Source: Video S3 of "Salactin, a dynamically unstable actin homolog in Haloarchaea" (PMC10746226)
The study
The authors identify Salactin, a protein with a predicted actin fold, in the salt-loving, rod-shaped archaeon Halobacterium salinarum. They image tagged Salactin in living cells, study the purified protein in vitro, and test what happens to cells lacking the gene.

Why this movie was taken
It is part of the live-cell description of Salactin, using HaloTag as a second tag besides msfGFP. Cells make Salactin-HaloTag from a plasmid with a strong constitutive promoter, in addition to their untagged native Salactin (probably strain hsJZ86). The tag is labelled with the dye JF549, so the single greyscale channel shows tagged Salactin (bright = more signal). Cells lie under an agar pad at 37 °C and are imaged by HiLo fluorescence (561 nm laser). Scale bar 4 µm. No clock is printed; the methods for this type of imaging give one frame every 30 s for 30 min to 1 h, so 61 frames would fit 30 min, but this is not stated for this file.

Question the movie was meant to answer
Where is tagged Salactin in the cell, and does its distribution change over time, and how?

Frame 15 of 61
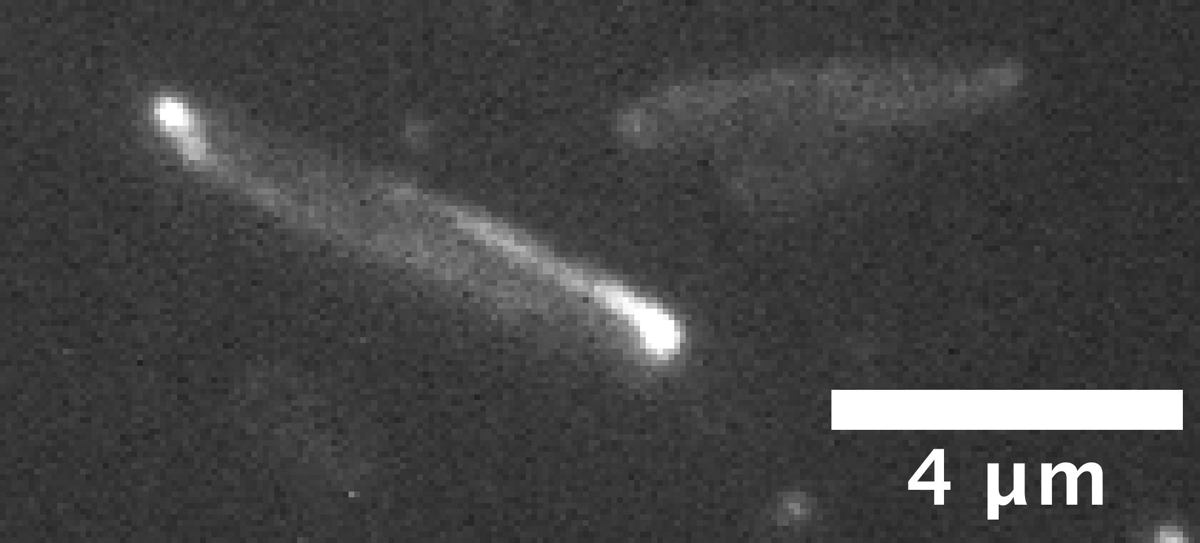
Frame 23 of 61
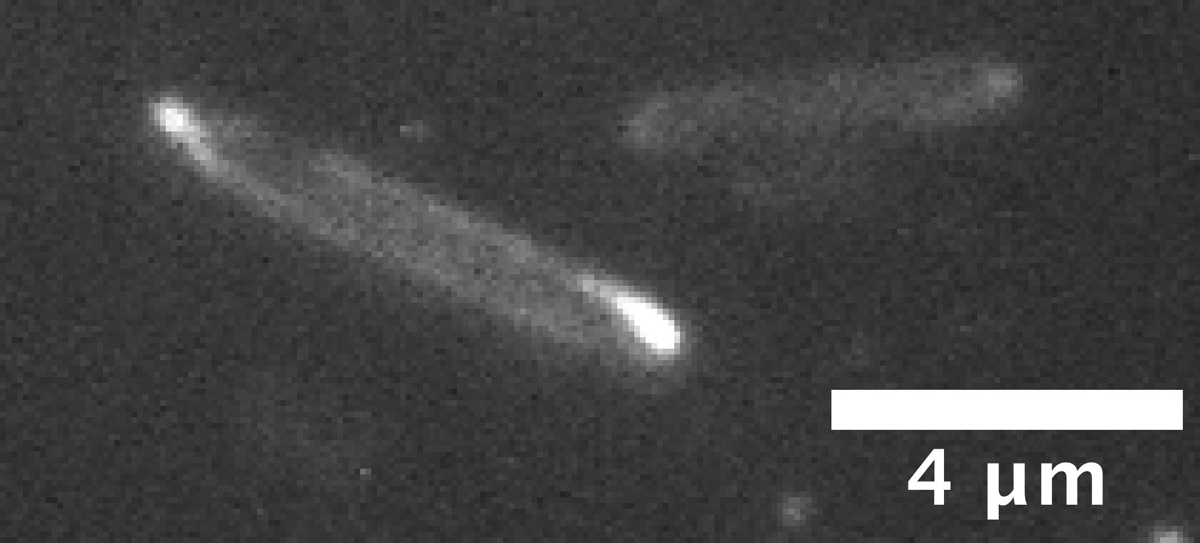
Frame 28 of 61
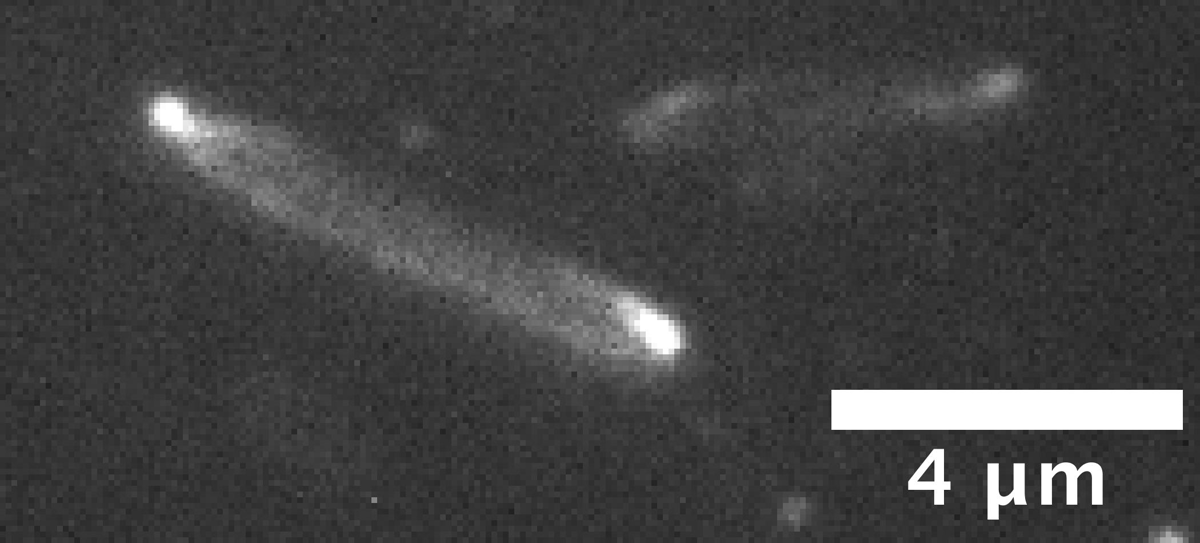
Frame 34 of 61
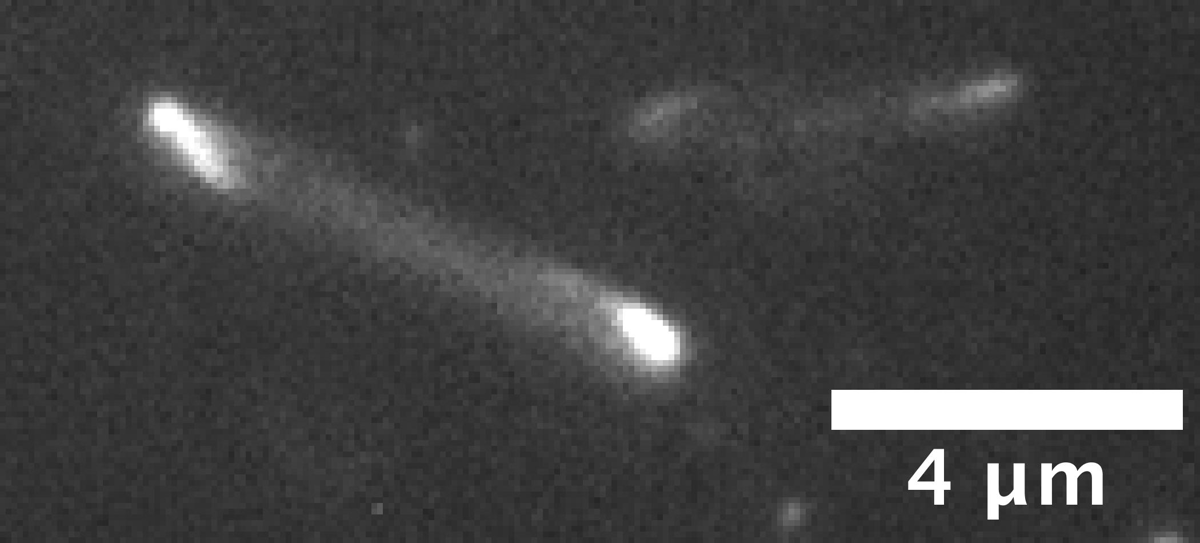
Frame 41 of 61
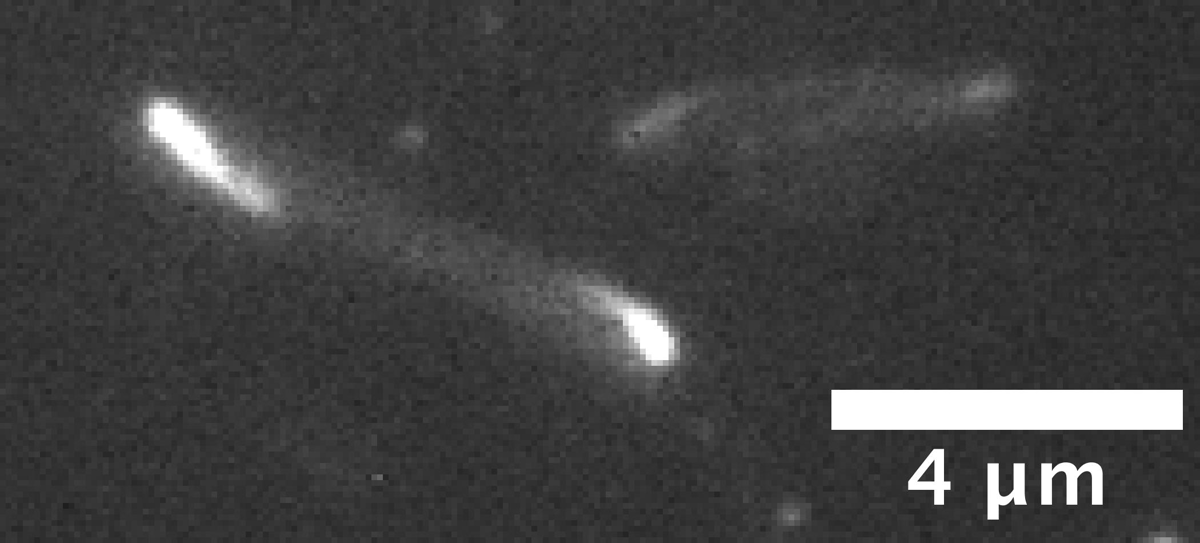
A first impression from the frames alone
Filaments in one polar array grow at different rates and collapse individually. Seen: the brighter filament loses about 2 µm at frame 22 while the dimmer one beside it keeps extending until it vanishes at frame 28. At the other pole the bundle's bright part drops back at frame 43 while its leader keeps growing. Inference: the switch to disassembly acts on single filaments or small bundles rather than on the whole cell. The survivor acts as an internal control against bleaching or defocus for these losses.

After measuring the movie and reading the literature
Neighbouring Salactin filaments can collapse one at a time
In a salt-loving archaeon, a track of the actin relative Salactin that looks like one filament sometimes loses part of its signal in one step while a longer filament beside it keeps growing (five events in three of six movies), as the source paper already suggests from its own kymographs.

Salactin filaments grow slowly from the poles of Halobacterium salinarum and collapse within a frame. The first reader proposed that neighbours in one polar array grow at different rates and collapse individually. What could not be tested comes first: statistical independence of collapses (too few events), whether each unit is one filament (no super-resolution), and mass balance (saturated poles).

Individual collapse is seen in five events in three of six movies. In the main movie a kymograph of the upper edge shows two tips advancing from the right pole, a bright step about 1 µm behind a dim one. At frame 22 the zone behind the bright step loses 28.8±1.7 grey levels while the dim zone ahead is unchanged (-1.0±1.9). At frame 28 the same zone loses 28.0±1.0 and the distal zone 32.5±1.4. So the 'brighter filament' is probably the overlap of two similar units. The survivor advances from 2.24 to 1.83 µm between frames 21 and 26. At the other pole frame 43 removes 38.6±4.1 while the leader grows on to frame 50. A second cell does not dim.

The recurrences are S6 at frame 79 and S1 at frames 98 and 111. Not everything fits. In S2 the longer part is lost first, S4 is ambiguous, S5 has nothing to test, and at S1 frame 95 the leader itself fades briefly. Falls at frames 5, 33 and 56 of the main movie are only 17-24 levels, so a universal unit brightness is not shown. Near the right pole the frame-22 loss is masked by a local rise.

Different growth rates are not supported. For the one pair measured over matched frames 14-21 the tips advance 94±9 and 89±8 nm per frame with a steady gap. Longer, unmatched windows give 76±9 and 95±3, so equality is provisional. With 30 s frames, about 3 nm/s agrees with Fig. S4D.

Best explanation: some diffraction-limited tracks hold several filaments or small bundles, and one can collapse while another continues (about 90% for the counted events). The mechanism of the switch is untested.

The source paper already reports this: multiple depolymerization events within an apparent single filament, Fig. 2E, with ParM as the analogy. Related bundles are known for ParM and microtubules. Only the step sizes and tip gap of one pair are added, so interest is low.

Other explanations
1. One tapered filament of variable thickness: about 4%. A sharp moving step and loss of roughly half the proximal signal with an intact distal part argue against it. 
2. Focus, illumination or bleaching: <2%. One-frame loss in one track, distal part of the same track and second cell unchanged. My static-spot focus control failed (void in a check, too noisy). 
3. A filament swinging sideways or out of the illuminated layer: about 4%. It would have to leave within one frame; not fully excluded because the poles saturate. 
4. Different growth rates of neighbours: not supported for the one pair tested over matched frames; the unmatched windows point the other way.

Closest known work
PMC10746226 (source, opened; nearest): same phenomenon and same conclusion in Fig. 2E. Left as new: only the step sizes and the tip gap of one pair, a measurement rather than a finding. 
PMC4911067 (opened): pSK41 ParM-YFP in E. coli, probable bundles, no catastrophe seen; cites R1 ParM bundles of three to five filaments. 
PMC3578873 (opened): microtubules in MAP65 bundles in vitro, several tips per kymograph, leaders and followers; different polymer. 
PMC3794156 (not opened, abstract opening only): ParM filament structure and dynamic instability.

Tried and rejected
Different growth rates: not supported in f14-21. Common unit brightness: not supported beyond one main-movie pair and the S1 events, since f5, f33 and f56 are smaller. My earlier wording that losses run back to the pole: withdrawn for f22. S1 f95 as a survivor event: withdrawn. Static-spot focus control: void, then too noisy. First kymograph strip too wide. S6 threshold tip tracking too noisy. Lower-edge fall near f35 only 2 MAD, not counted.

